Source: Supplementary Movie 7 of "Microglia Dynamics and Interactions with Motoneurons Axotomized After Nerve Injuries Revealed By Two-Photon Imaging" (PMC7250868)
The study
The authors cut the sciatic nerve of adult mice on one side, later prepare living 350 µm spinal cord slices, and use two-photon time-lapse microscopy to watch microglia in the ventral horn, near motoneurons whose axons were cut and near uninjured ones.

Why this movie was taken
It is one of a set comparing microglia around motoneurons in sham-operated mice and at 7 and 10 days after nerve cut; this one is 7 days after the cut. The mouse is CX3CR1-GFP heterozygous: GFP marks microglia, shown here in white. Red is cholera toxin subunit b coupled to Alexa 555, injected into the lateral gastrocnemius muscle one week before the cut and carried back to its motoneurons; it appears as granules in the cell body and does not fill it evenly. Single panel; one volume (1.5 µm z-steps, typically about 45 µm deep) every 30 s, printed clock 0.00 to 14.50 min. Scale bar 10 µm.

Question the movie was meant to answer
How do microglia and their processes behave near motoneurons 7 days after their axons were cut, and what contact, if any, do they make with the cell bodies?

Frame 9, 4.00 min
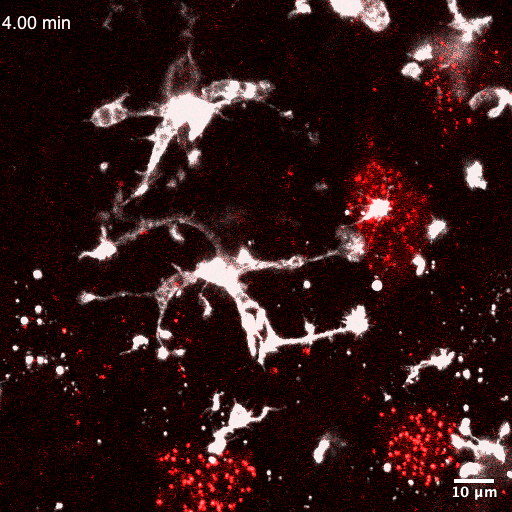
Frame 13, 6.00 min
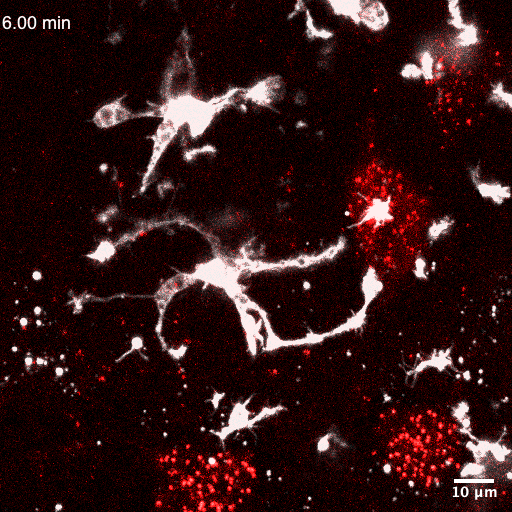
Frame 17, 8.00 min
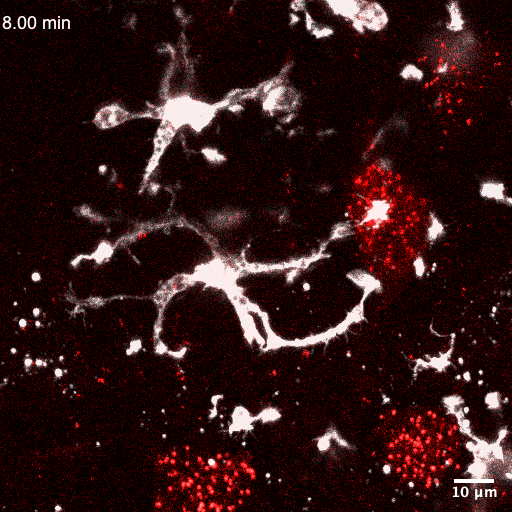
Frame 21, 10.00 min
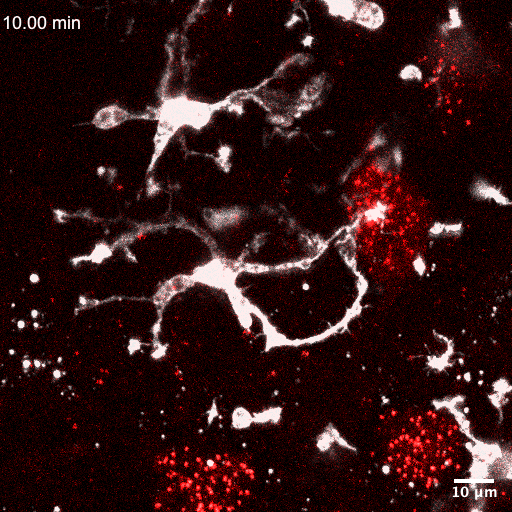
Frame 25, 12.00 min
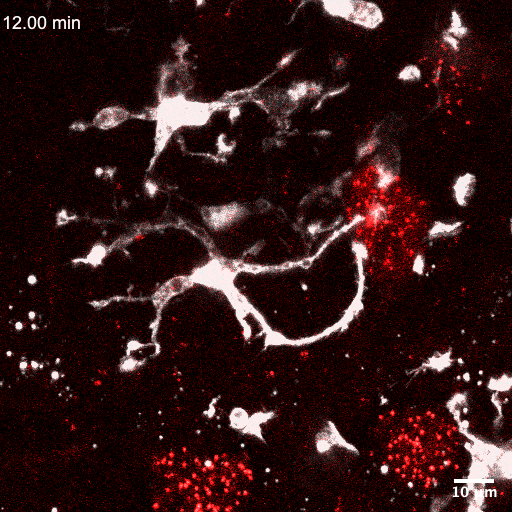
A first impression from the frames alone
The two arms may be tracing the outline of an unlabelled cell rather than only homing on the labelled motoneuron. Seen: from about 4.5 min the lower arm turns from its straight outward course and climbs along a smooth curve. By 9.5-11 min it and the upper right arm form an almost closed loop, roughly 20-25 µm across, around a dark area, and the shaft keeps that curve after the tip withdraws. The same cell also arches smoothly over another dark area on its left side. Established: the tracer labels only gastrocnemius motoneurons, while sciatic cut axotomizes many others, so injured but invisible cell bodies are expected here. Inference: the loop could be two arms crawling around an unlabelled neuron and meeting where its surface adjoins the labelled one. The notes take the labelled neuron as the target, and this reading would change the interpretation of both the turn and the meeting of the arms. A GFP-bright sphere lies inside the loop in projection, so the area is not empty at every depth.

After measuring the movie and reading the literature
Two microglial arms briefly close a loop
In one movie, two arms of one immune cell briefly close a loop in the flattened image as both reach the border of one marked injured nerve cell; their shapes do not fit two arms hugging a hidden cell, but the movie cannot show whether one is there.

What cannot be tested comes first. Depth is lost in this projection, so contact, and the presence of an unlabelled cell in the loop, cannot be shown or excluded. A shadow test had no power: even the labelled motoneuron is not a dark hole here. Attraction was not manipulated.

The first reader saw a real event, once, in one cell. The lower arm of a reactive microglia points right until about 4.5 min, then swings upward over the next minute. By 11 min it is an even arc of radius 17 µm, within 0.3 µm of a circle. The two arms close in projection around about 400 µm² in frames 21-23, three of the five frames tested. Smooth drift was removed and does not create this.

The proposed meaning, two arms tracing one hidden neuron, is not supported. Arms lying on a convex cell should bow outward. The lower one does; the upper one does so in none of 30 frames, being nearly straight with a slight inward bow. My first figure for that bow, 3-5 µm, was too large because it included the bend toward the labelled cell. The lower tip's cup spreads 6-8 µm inside the circle set by its own shaft, the shaft later moves about 2 µm inward, and late filopodia point both ways. Passing above or below a cell, or tissue deformation, could explain these. Curved processes also occur in the sham movie, and no two-arm loop was seen in sampled frames of three other movies.

The simpler account is the authors': 2 of 2 arms reach the border of the same labelled motoneuron. The lower tip arrives there as it turns; the upper arrives, retreats and returns; the lower tip opens a cup at that border. Figure 5b shows these same arms and cups. Three facts weaken it. The arc is concave away from the labelled cell. The tip was already within 2-4 µm for minutes before turning. And a neighbouring microglia opens a large cup away from any labelled cell body, so cups are not confined to labelled cells. I give it about 70%.

The reading left open is narrower: the lower arm alone may lean on an unlabelled structure, about 14%. The source paper is the nearest known work and already shows the event, without discussing the loop; reversible neuronal envelopment by reactive microglia is known elsewhere. Interest is low unless single planes and a neuronal or extracellular label can be obtained.

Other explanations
Unlabelled neuron outlined by BOTH arms (first reader), about 8%.
For: such neurons are expected by the design; loop size suits a neuron; lower arc is smooth; filopodia lie mainly on its convex side in frames 16-22 (by eye); an upper-microglia cup forms at an unlabelled site.
Against: upper arm never bows outward (0 of 30 frames), though it is nearly straight, so this is weaker than first measured; the cup reaches 6.3-8.5 µm inside the circle fitted to the lower arm at frame 16 (frames 17-20), but could pass above or below a cell; from frame 18 to 30 the arm's inner edge shifts 2-2.5 µm inward while a faint speck in the loop moves under 1 µm, which may be thickening or deformation; late filopodia also point inward.
Shadow test: no power, see below.

LOWER ARM ALONE resting on an unlabelled structure (cell, dendrite, vessel), about 14%. The upper-arm evidence does not bear on it.

GFP sphere at the motoneuron edge as the trigger, about 5%: the tip covers it in frames 12-17 at the turn, but a faint sphere is seen beside the kink in frames 18-20, so no uptake is visible.

Drift or focus artefact, about 3%: drift is smooth and removed; the sphere in the loop is stable to about frame 24 and fades in 25-28, consistent with axial drift, while the arms stay bright.

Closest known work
PMC7250868 (source, opened) is nearest: same arms and cups, read as directed to the labelled cell. Left over: the curved path and brief loop, which it shows but does not discuss.
PMC12782555 (opened, passages): reactive microglia in prion-infected slices reversibly envelop neuronal cell bodies. Differs: body-to-body contact in cortex, not two processes closing a ring.
PMC4916329 (opened, passages): processes wrap swollen axons in cortical slices; labelled and recorded neuron.
PMC7203341 (opened, passages): review of glia on axotomized motoneurons.
PMC10570379, PMC10902105 (search results, not opened): shadow imaging, which could settle this.

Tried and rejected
Shadow test: loop background is not darker than elsewhere (93rd percentile of 1,101 discs, both channels), but glow from nearby arms raises it and green is clipped near zero. The labelled motoneuron is not a dark hole here (green 75th percentile 9, loop 0), though one is in the 10-day movie (median 5 vs 18 around it). No power, so not used.
Upper-arm sag of 3-5 µm: reduced after a check showed that much of it was the bend toward the labelled cell.
Filopodia count: unreliable except as a rough guide at frame 30. Automatic upper-tip tracking fails in frames 8-10. Sphere in the loop as proof of emptiness: rejected, depth unknown. Left arch as a second outline: not circular.

